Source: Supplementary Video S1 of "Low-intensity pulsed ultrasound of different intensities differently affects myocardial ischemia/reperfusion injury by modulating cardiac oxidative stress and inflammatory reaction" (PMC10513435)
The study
The authors apply low-intensity pulsed ultrasound at 0.1, 0.5 or 2.5 W/cm² to rat hearts after ischemia/reperfusion and to cultured human pluripotent stem cell-derived cardiomyocytes (hPSC-CMs) after simulated ischemia/reperfusion (3 h of hypoxia, then normal oxygen and medium). They measure cell injury, cell death, oxidative stress and inflammation.

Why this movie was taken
It is one of eight movies, one per culture group, used as a visual check of cell condition beside a cell viability assay. This is the C-sham group: control hPSC-CMs given sham operations for both treatments, so neither the hypoxia chamber nor ultrasound. Single panel, transmitted light microscopy, greyscale, no fluorescent marker or stain mentioned. Black side borders are not image. Scale bar 100 µm. No clock is printed; the frame interval, playback speed and day of filming are not stated.

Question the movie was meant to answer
What do untreated control cardiomyocytes look like, and what movement, if any, do they show over time and across the field?

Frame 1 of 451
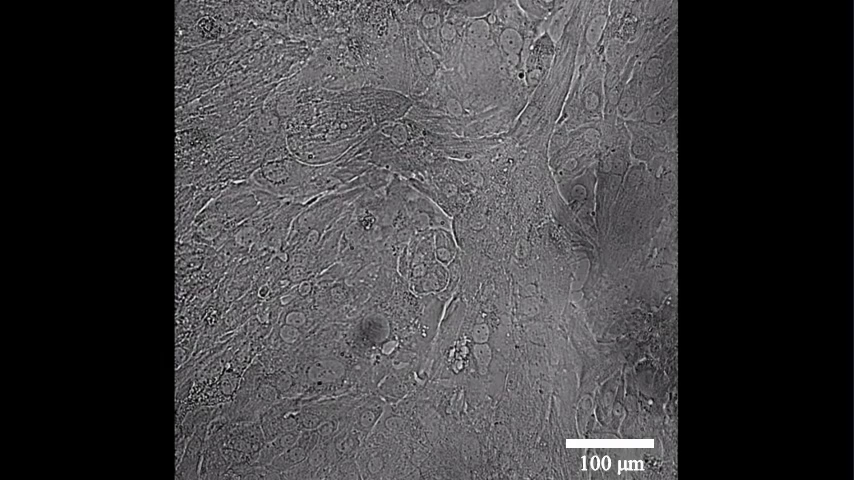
These human stem cell-derived cardiomyocytes form a confluent sheet, spread flat and joined to their neighbours, as expected for a control culture spared both hypoxia and ultrasound. In such cultures, pacemaker-like cells usually fire spontaneously. Each action potential opens L-type calcium channels, the sarcoplasmic reticulum releases more calcium, and myosin pulls on actin until SERCA and the sodium-calcium exchanger clear the calcium again. Gap junctions spread the excitation, while adherens junctions and desmosomes carry the force between cells. Hypoxia followed by reoxygenation would threaten this by draining ATP, overloading calcium and generating oxidants; this group gives the baseline for that comparison.

The cells look largely intact: many keep smooth, oval nuclei with distinct nucleoli, and there is no widespread rounding, blebbing or detachment. Long, aligned fibrous bundles cross parts of the sheet and converge near its centre and along its right side, probably myofibril-rich cells under tension, though individual sarcomeres are not resolved and stromal cells could contribute. Granular patches may be mitochondria, lipid or vesicles, and a few refractile clumps are probably dead cells or debris, common in healthy cultures. A single frame cannot show whether the sheet is beating, or at what phase; movement in later frames must establish that.

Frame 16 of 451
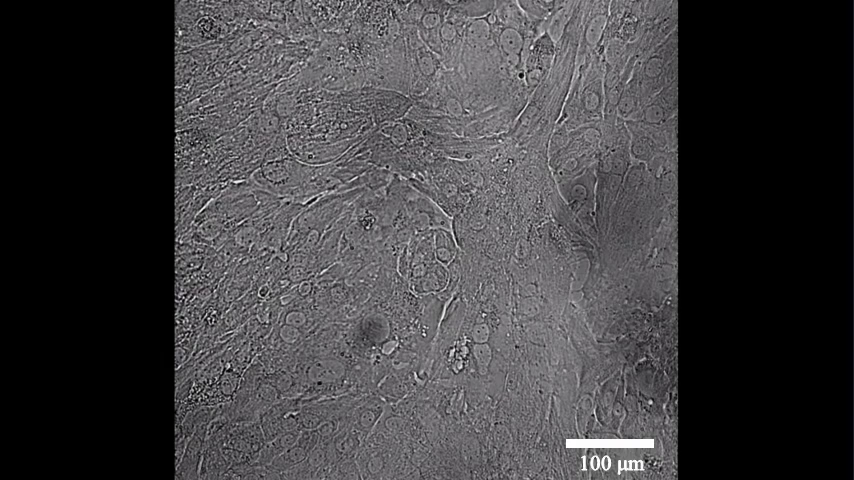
The sheet is mechanically quiet over this interval. Nuclei, cell borders and the aligned fibrous bundles keep their positions relative to one another, with no visible shortening, recoil or tug on neighbouring cells, even in the fibre-rich area beside the large curved cell. In a coupled sheet, a contraction would usually drag nuclei and granules along the bundles and then let them spring back.

The simplest reading is that the cells are in diastole, with cytosolic calcium low and few myosin heads pulling on actin. Spontaneously beating stem cell-derived cardiomyocytes often rest for a second or more between beats, and because the frame interval is unknown, this stretch may be only part of one pause. The cells could also be non-beating here, or a beat could have fallen between the sampled frames. Stillness is not a sign of injury: the cells remain spread and attached, with no new rounding or blebbing.

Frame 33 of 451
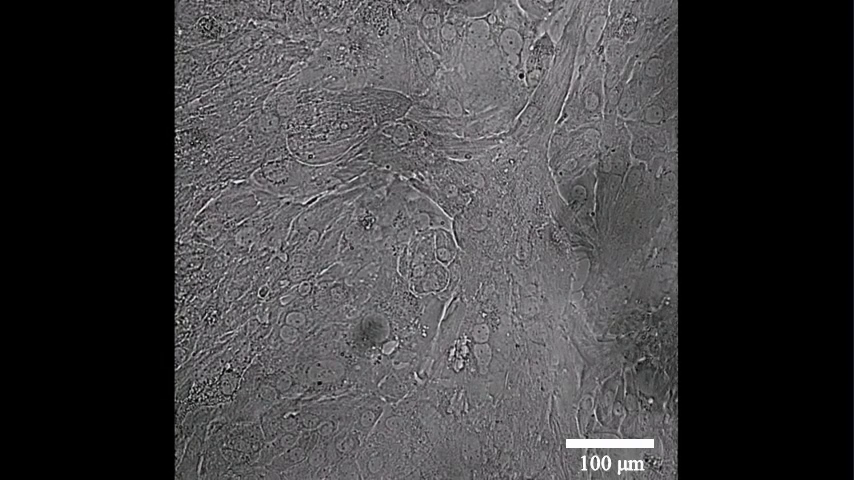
The sheet fires its first beat and is already most of the way through relaxation. The cells rest until about frame 26. By frames 27 to 28 the large curved cell's rounded lower border has faded and the nucleus beside it has narrowed, and by frame 33 that border is sharp again. An onset this abrupt fits an action potential raising calcium, which lifts troponin-tropomyosin's block on actin so that myosin can pull. The return to the same layout shows a true contraction and recoil, not stage or focus drift, and supports reading the earlier stillness as diastole.

The cells do not all pull together. At frame 27 the small ringed body below the curved cell is drawn about 1 µm toward that cell. By frames 30 to 32 it has been pulled almost 4 µm the opposite way, toward the granular cells at the left edge, while the curved cell is already recovering. Those edge cells were therefore probably stretched first by their neighbours and then shortened themselves, because calcium or force rises later there. At frame 33 the long bundles between the rounded cell cluster and the fan are still slightly displaced. The cluster and the paired nuclei beside the refractile clump move a micrometre or less.

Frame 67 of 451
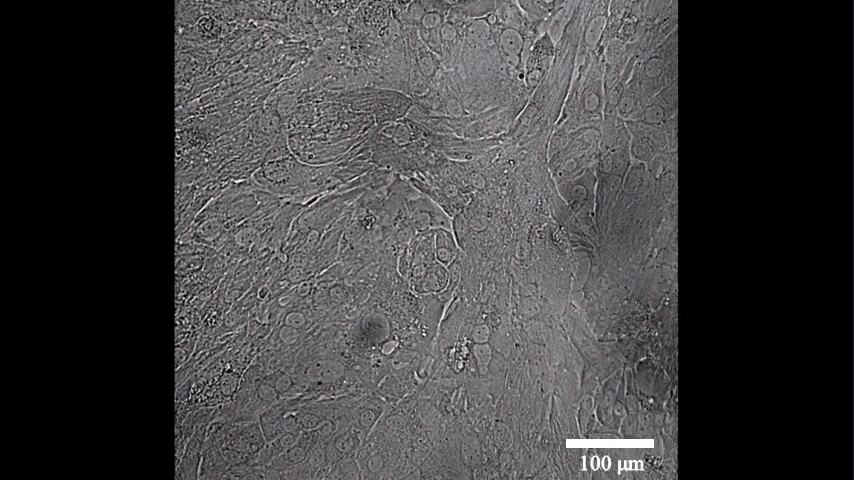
The sheet finishes relaxing from its first beat, rests, and then beats again. The last displacement, in the long bundles beside the fan, fades by about frame 37, and the cells then lie still until frame 59. At frame 60 the large curved cell's lower border disappears and the nucleus beside it narrows, so the second onset comes about 33 frames after the first. Two such events in the same cells make spontaneous, regular beating likely.

The contraction again passes between regions. At frames 60 to 62 the cells around the curved cell shorten and draw the ringed body about 2.5 µm toward them. From frame 63 the curved border is back, but the ringed body is now pulled about 3.5 µm the other way, toward the granular cells at the left edge. At frame 67 that pull is easing and the long bundles beside the fan are at their greatest displacement, a little over 1 µm. The current frame therefore shows late relaxation, with some cells still short while others have recovered. Different calcium or force kinetics, or later excitation, could cause this; coupled neighbours would then pull against one another within each beat. The cells remain spread and attached.

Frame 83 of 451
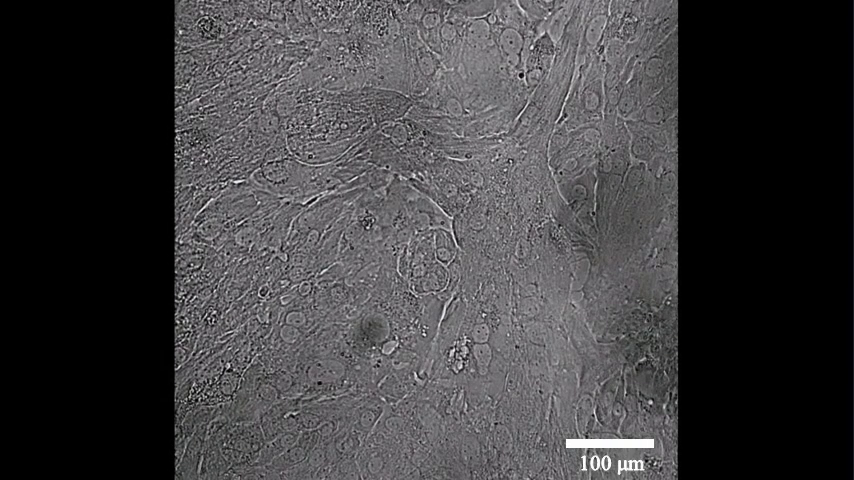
The sheet completes its relaxation and then rests. The small displacement left at frame 67 disappears by about frame 70: the long bundles beside the fan slide back by about 1 µm, the ringed body and the nucleus beside the large curved cell regain their resting places, and the granular meshwork at the sheet's right edge settles last. From there to frame 83 landmarks across the field hold their positions to within a few tenths of a micrometre.

From onset at frame 60 to full recovery the whole sheet was in motion for about ten frames, roughly a third of the interval between beats. Each cell's own shortening is briefer, but their staggered recovery lengthens the event. The flat rest that follows fits diastole, with cytosolic calcium low enough to keep most myosin off actin. Every landmark returns to the layout seen before the beat, so there is no residual contracture, and the cells stay spread and joined with no new rounding or blebbing.

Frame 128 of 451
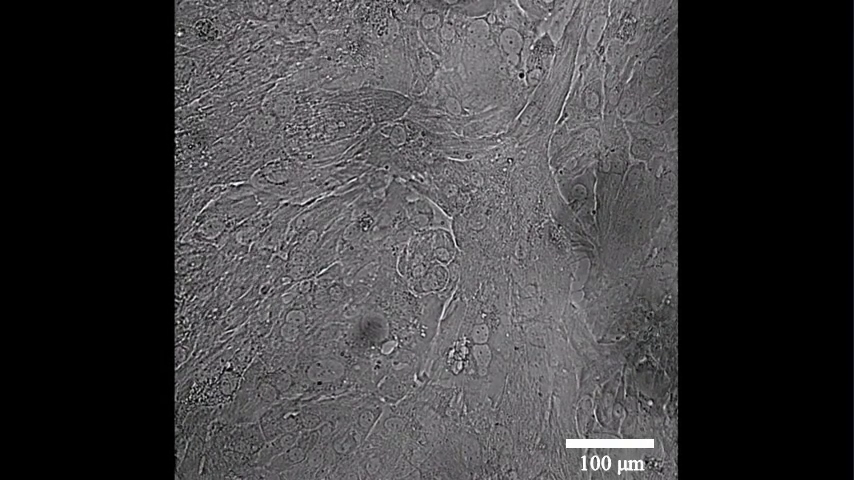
The sheet keeps beating: it rests, contracts near frame 93, recovers, rests again and starts another contraction at frame 127, just before the current frame. Around the large curved cell the bundles pull into tighter alignment, the lower border loses its sharp outline and the neighbouring nucleus narrows. After the beat at 93 the whole sheet takes about ten to twelve frames to return fully to rest, so diastole occupies roughly two thirds of the cycle.

The onsets near frames 27, 60, 93 and 127 are 33 to 34 frames apart. Spontaneous action potentials probably set this rhythm, and the recoil fits calcium removal by SERCA and the exchanger, with elastic tissue restoring cell shape.

At frame 128 the cells around the curved cell are short and the ringed body is displaced about 2.5 µm toward them, as in the first phase of the earlier beats. The motion is largest in the fibrous area on the left, at 2 to 4 µm, while the paired nuclei by the refractile clump move only about 1 µm. Fewer myofibrils or firmer anchorage there could explain this.

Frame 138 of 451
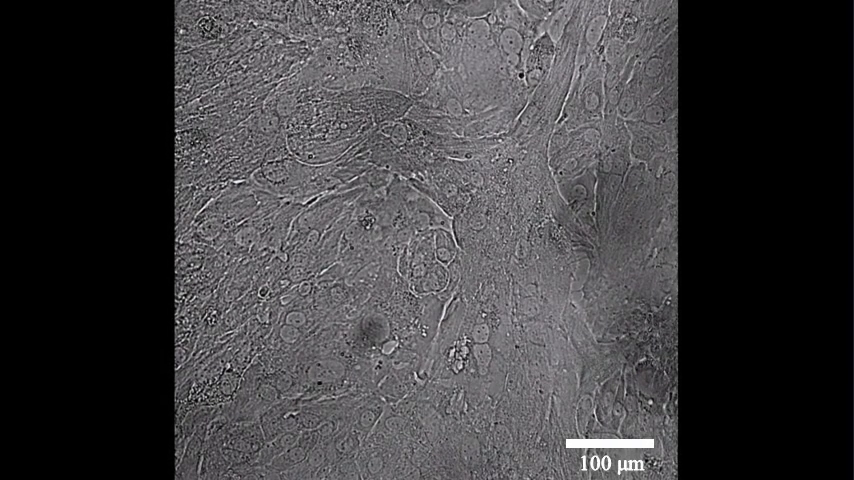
The contraction passes from one group of cells to another before the sheet relaxes. The cells around the large curved cell hold their shortened shape to about frame 130. By frame 133 that cell has regained its rounded lower border and the nucleus beside it has widened. Lower on the left the movement is only then at its height: the ringed body, first drawn 2.6 µm toward the curved cell, has swung more than 4 µm the other way by frames 132 to 133, and the left paired nuclei shift with it by about 2.5 µm. The long bundles beside the fan peak last, near frame 135. All are close to rest by frame 138.

Early-shortening cells near the curved cell are thus pulled longer again while the granular cells at the left edge shorten, an internal tug-of-war. The same order appeared in most earlier beats. In other stem cell-derived sheets, excitation ran in one direction while contraction began at several sites (PMC7511828), so differing calcium or myofibril kinetics could explain the order as well as slow conduction could. Neither voltage nor calcium is imaged. Borders inside the rounded cell cluster sharpen with the recoil while its outline shifts by about half a micrometre, so it may be passively squeezed.

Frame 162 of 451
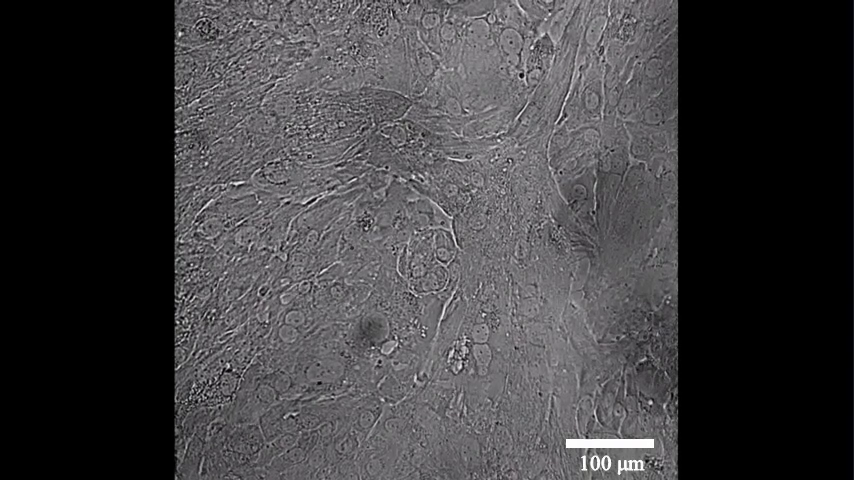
The sheet spends most of this interval in diastole, then fires its next beat. From frame 138 to 158 the large curved cell keeps its rounded lower border and its neighbours hold position; by frame 162 that border has flattened and faded, the granules above it are drawn into tighter rows, and the nearby nucleus has narrowed again. This onset comes about 34 frames after the one near frame 128, so the rhythm looks steady, as expected if one pacemaker region, probably within or coupled to this sheet, repeatedly drives it to threshold.

The flat hold followed by an abrupt change fits a calcium transient switching on myosin, rather than slow tension build-up. Several nuclei in the left half become clearer or fainter with little sideways travel, probably because shortening cells thicken and carry them through focus. The paired nuclei by the central refractile clump again barely move, so the uneven motion recurs from beat to beat, which favours fixed differences in myofibril content or anchorage.

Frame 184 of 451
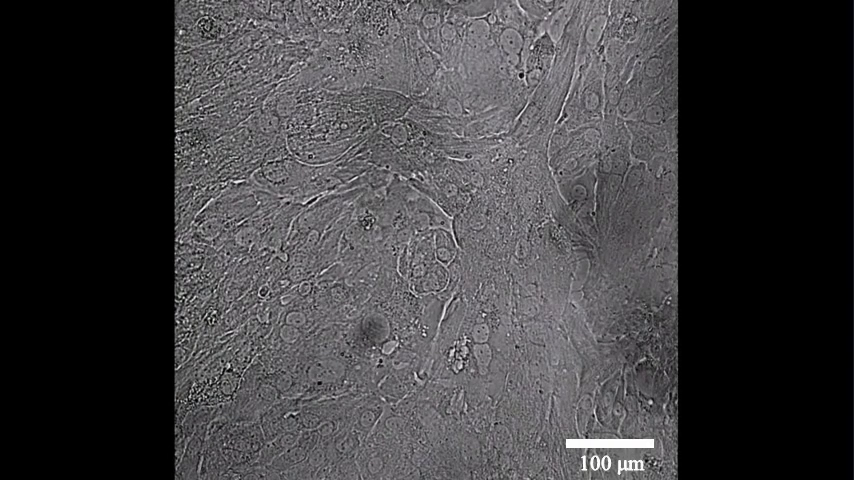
The sheet finishes another beat in stages and returns to diastole. By frame 166 the large curved cell has much of its rounded lower border back and the granules inside it are spreading out. At the same moment the cells nearer the left edge are at their shortest, with the ringed body pulled almost 4 µm toward that edge. They let go by frame 168, and the long bundles beside the fan settle only by about frame 172. The cells then hold still to frame 184 with no second twitch, so any calcium release during this rest is too weak or too local to shorten them visibly.

The right side takes part in the same beat. Its cells begin moving with the others but peak later and by about a micrometre, with the clearest motion in the long bundles rather than the fan itself. Gap junctions probably bring every region the same excitation, while slower or weaker shortening makes some regions late; passive pulling by neighbours remains possible. The paired nuclei by the refractile clump move no more than about a micrometre. The cells remain attached, with no lasting displacement.

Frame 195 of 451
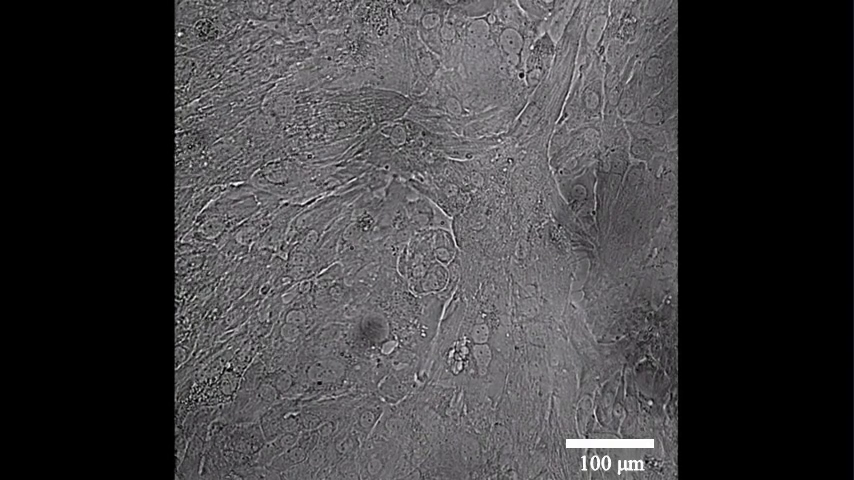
The sheet rests in diastole and then fires another beat, about 33 to 35 frames after the last. Through frame 194 the large curved cell keeps its sharp lower border. By frame 195 that border has faded, its granules lie along tighter, straighter lines, and the nucleus below and beside it has flattened. The ringed body lower on the left is drawn more than 2 µm toward these shortening cells, while the paired nuclei by the refractile clump and the fan of bundles move about a micrometre or less.

Such nearly even spacing across successive beats suggests a stable pacemaker rather than random triggering. In other studies, stem cell-derived cardiomyocytes have little of the potassium current IK1 that holds adult ventricular cells at rest, which leaves them depolarised and spontaneously active; how much funny current contributes is debated (PMC10751953). Inward current through the sodium-calcium exchanger could also help drift the membrane back to threshold. That slow drift probably occupies the mechanically silent pause seen here, though voltage is not imaged. Without a known frame interval, the rhythm cannot be given as beats per minute.

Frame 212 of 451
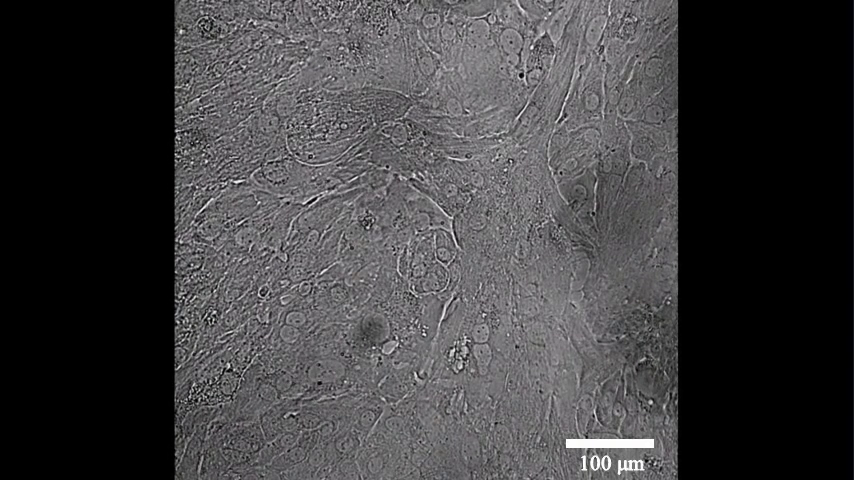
The sheet relaxes from the beat in stages and rests. By frame 198 the large curved cell has its rounded lower border back, its granules have spread from tight rows, and the nucleus beneath it is oval again. The cells lower on the left are then at their shortest: from frame 198 to 201 the ringed body is held more than 4 µm from the place it occupied in this beat's first phase relative to rest, toward the granular cells at the left edge. They recover between frames 202 and 205, together with the long bundles beside the fan, and nothing moves from there to frame 212.

The late change near the left edge is therefore a later contraction, not just a slow tail of relaxation. The direction of pull reverses between the two phases, which late sharpening of the image could not produce. Those cells may be excited later, or may release calcium and build force more slowly.

The return of borders and nuclei to their resting layout shows that the deformation is elastic, with no visible slippage at junctions or residual contracture. Sustained contracture would suggest calcium overload or ATP shortage; its absence fits a control sheet with working calcium removal, though neither calcium nor ATP is measured here.

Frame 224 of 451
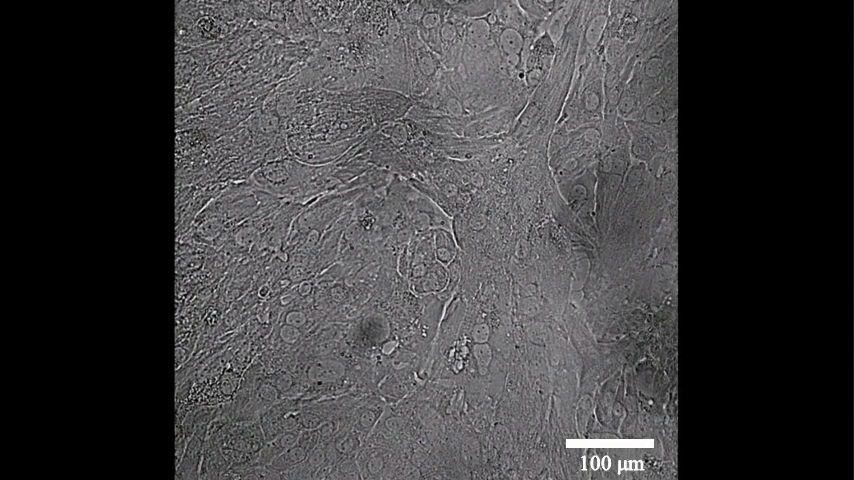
The sheet stays in diastole, with no visible shortening. The large curved cell keeps its rounded lower border, the nucleus below it stays oval, and the granular clump, paired nuclei and small rounded bodies on the lower left hold their spacing throughout. Changes in fine texture there are no larger than frame-to-frame flicker, so the late-contracting cells at the left edge are at rest along with everything else.

Measured from full recovery near frame 205, the silent phase now covers about 19 frames, more than half of the roughly 34-frame cycle. The lack of gradual tightening suggests that calcium stays too low to engage enough myosin for visible shortening, even if pacemaker cells are already depolarising toward threshold, which this movie cannot show. If the rhythm holds, the next beat should begin near frame 228; a delay would be the first sign of irregular pacing.

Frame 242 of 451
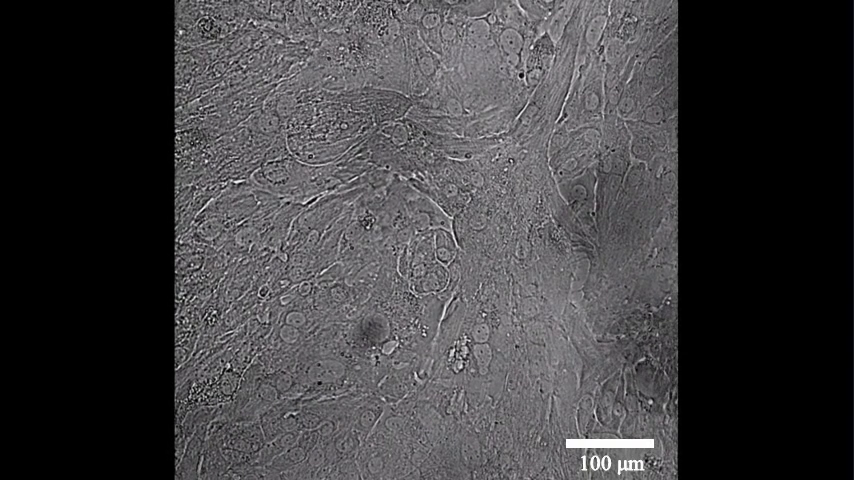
The sheet fires its next beat on schedule: the cells are at rest at frame 227 and clearly shortened at frame 228. The large curved cell has lost its rounded lower border and the nucleus below it is narrowed. This supports a steady pacemaker, although its location remains unseen.

The cells then shorten and recover at different times. At frame 233 the curved cell's border is still faint, while farther down on the left shortening is growing rather than fading: the ringed body is about 3 µm out of place and reaches about 4 µm at frame 234. By frame 236 the border is back, yet those lower cells and the long bundles beside the fan remain displaced until about frames 239 to 241. The sequence matches earlier beats, so it is probably a fixed property of these regions, such as differing calcium handling, myofibril content or time of excitation. The whole event lasts about 13 frames. The sheet is at rest by frame 242 with no second twitch or lasting distortion, so each contraction still appears to be fully reversed.

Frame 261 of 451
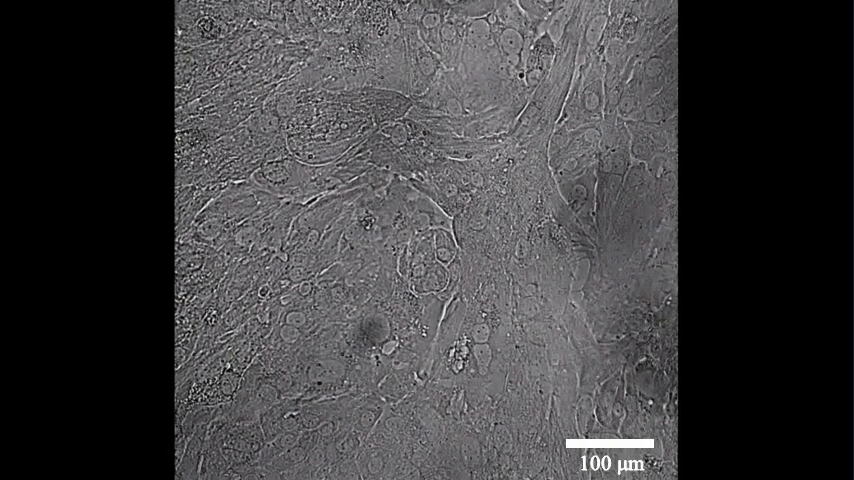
The sheet spends this whole interval in diastole. From frame 242 to 261 the large curved cell keeps its rounded lower border, the nucleus below it stays oval, and the rounded cell cluster, the paired nuclei and the fan of bundles hold their spacing. Near the fan, slight changes in texture late in the interval come with no displacement above about 0.2 µm, where a beat moves these cells by about a micrometre, so they are probably flicker and not an early contraction on that side.

No extra or early beat interrupts the rest, which has now lasted about 20 frames since full recovery near frame 241. The last onset was at frame 228, so on the rhythm of 33 to 35 frames the next is due almost at once. Continued stillness at this point is within normal variation for a pacemaker drifting to threshold and says nothing yet about a slower rate. The cells remain spread and joined.

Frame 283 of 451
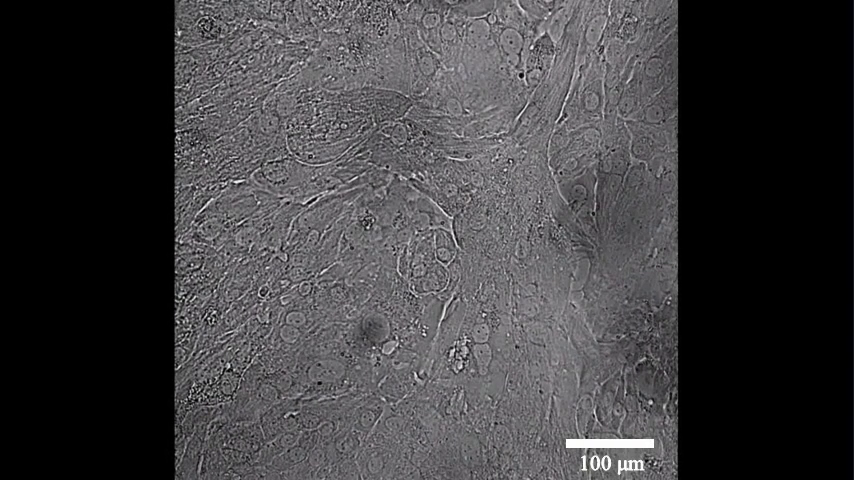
The sheet contracts, relaxes in stages and returns to diastole. The onset comes at frame 264, about 36 frames after the last, so the rhythm varies by a few frames around its average. Cells near the large curved cell and bundles of the fan begin to move in the same frame, so neither side visibly leads. In other stem cell-derived sheets excitation travels at roughly 0.2 m/s (PMC5570338, PMC7511828), which would cross a field this wide in about two milliseconds; near-simultaneous onset is what such coupling would give.

Peak shortening, by contrast, is staggered. By frame 265 the curved cell's border has flattened and the nucleus below it has narrowed. By frame 268 the nucleus is oval again and the border is back but faint, while the ringed body lower on the left is pulled about 4 µm toward the granular cells at the edge. The long bundles beside the fan peak later still, near frame 271. By frame 273 all have returned. Regional differences in calcium release or force build-up fit this better than a smooth wave of excitation, though neither is imaged. From there to frame 283 the cells hold still, with no second twitch or residual shortening.

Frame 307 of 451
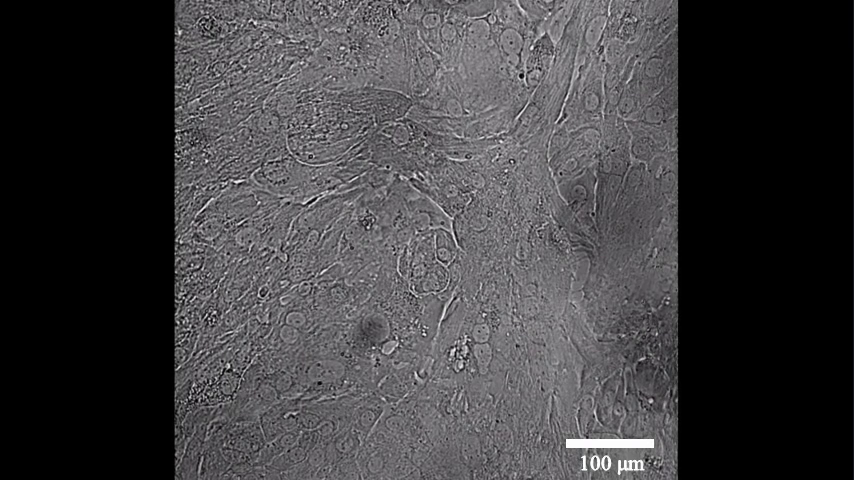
The sheet rests, then contracts at frame 298 and has almost relaxed by the current frame. From frame 283 to 297 the large curved cell keeps its rounded border and the oval nucleus beside it, with no early beat. At frames 298 to 299 the border is lost and the surrounding cells have moved by about 2 µm. By frame 301 the ringed body lower on the left has swung almost 4 µm toward the granular cells at the edge. By frame 303 the curved border is clear again. The beat falls 34 frames after the last, so the pacemaker is back at its average interval.

At frame 307 the sheet is not yet fully at rest. The long bundles between the rounded cell cluster and the fan remain displaced by about 0.9 µm, and the elongated cell below the fan has regained a clearer outline, as expected for the region that regularly recovers last. The left side has come back to within half a micrometre. Large borders and the paired nuclei return to place, so there is no contracture.

